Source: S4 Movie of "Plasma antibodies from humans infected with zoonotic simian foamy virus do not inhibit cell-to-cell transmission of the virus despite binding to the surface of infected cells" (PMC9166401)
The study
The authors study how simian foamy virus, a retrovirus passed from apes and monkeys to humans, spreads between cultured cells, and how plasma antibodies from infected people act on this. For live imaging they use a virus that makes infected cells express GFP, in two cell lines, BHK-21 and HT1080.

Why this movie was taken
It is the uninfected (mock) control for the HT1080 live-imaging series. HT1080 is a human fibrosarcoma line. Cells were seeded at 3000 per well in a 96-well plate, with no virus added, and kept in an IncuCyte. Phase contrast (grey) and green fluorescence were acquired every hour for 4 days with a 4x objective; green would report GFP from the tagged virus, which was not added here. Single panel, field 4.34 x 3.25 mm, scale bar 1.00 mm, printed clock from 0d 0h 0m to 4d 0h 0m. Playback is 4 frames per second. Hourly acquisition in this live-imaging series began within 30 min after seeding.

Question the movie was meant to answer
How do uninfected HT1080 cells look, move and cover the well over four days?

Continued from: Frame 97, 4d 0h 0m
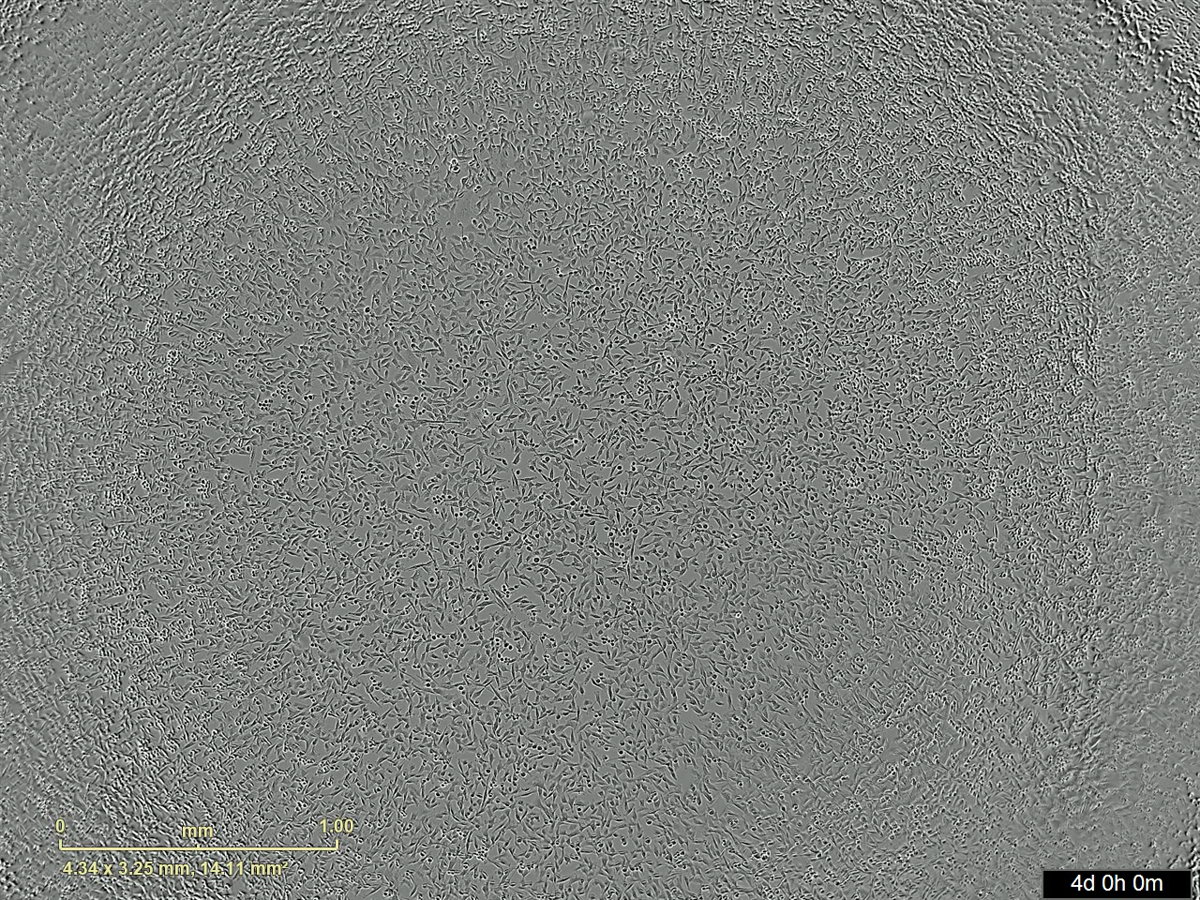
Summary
HT1080 fibrosarcoma cells grip matrix through integrins, extend actin protrusions, contract with myosin, crawl individually and divide; these mechanisms are known from other work. Cell state is unreadable at 0 h, probably because of condensation. At 1 h roughly a thousand cells, mostly compact, cover a few percent of the surface. Spindles and triangles become common between 7 and 13 h, beside cells that remain compact. Number stays flat until about 20 h, then doubles roughly every 16 h through about 3d 1h, without a synchronized burst; a few divisions can be followed from flat cell to bright doublet to two spread daughters. By 2d 1h the denser margins hold partly aligned cells while the centre keeps wide gaps. From 2d 13h to 3d 12h central gaps narrow without a cohesive sheet forming, mostly because centre and margin both multiply in place. Over the last twelve hours the central count still rises by about a third, the right-hand crowd hardly changes, and halos brighten. At 4d 0h only narrow openings remain, and GFP was never evident.

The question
The movie answers it well for appearance and cover: uninfected cells are compact at 1 h, mixed spindles, triangles and compact forms from 13 h, still separated by wide gaps at 2d 1h, and crowded at 3d 14h and 4d 0h. Margins fill before the centre. Movement is partly answered: while cells are sparse, about half can be linked from hour to hour, with steps of roughly 15–20 µm and net displacements of about 60–70 µm in 12 h. These are lower limits, since fast cells are lost. In the late crowd ordinary cells cannot be tracked, and sporadic field offsets of about 80 µm add apparent motion. Counts in the densest areas are probably too low, death cannot be measured, and the 0 h frame is unusable.

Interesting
1. One giant, granular cell in the right interior can be followed from about 3 h to 3d 18h. It crawls hundreds of micrometres, spreads or stretches to about 300 µm, and shows no division at hourly sampling while its neighbours double several times. A second giant flat cell, or pair, with a speckled, nucleus-like oval lies in the upper interior from about 3d 13h to the end. That these are cells is nearly certain; polyploidy, failed cytokinesis or cell fusion without added virus remain open. Nuclear and membrane labels with frequent imaging would separate them.

2. Knots of bright, rounded cells persist in the late crowd. Their grouping suggests weakened adhesion or piling more than single mitoses, and one rounded cell rode on the giant cell for many hours, but contrast rises in the whole layer and confidence is low to moderate. Phospho-histone H3, a live caspase reporter and medium replacement would separate mitosis, death and medium depletion.

3. The uneven seeding pattern lasts for days. Sides began about 1.5 times as dense as the centre and were still 1.3–1.6 times as dense at 2d 1h, although the cells crawl. Net displacements under 100 µm in 12 h against a 16 h doubling suggest that dispersal is too slow to even out density. The pattern is fairly certain, the cause probable. Tracking labelled nuclei after even or central seeding, with and without a proliferation blocker, would test it.

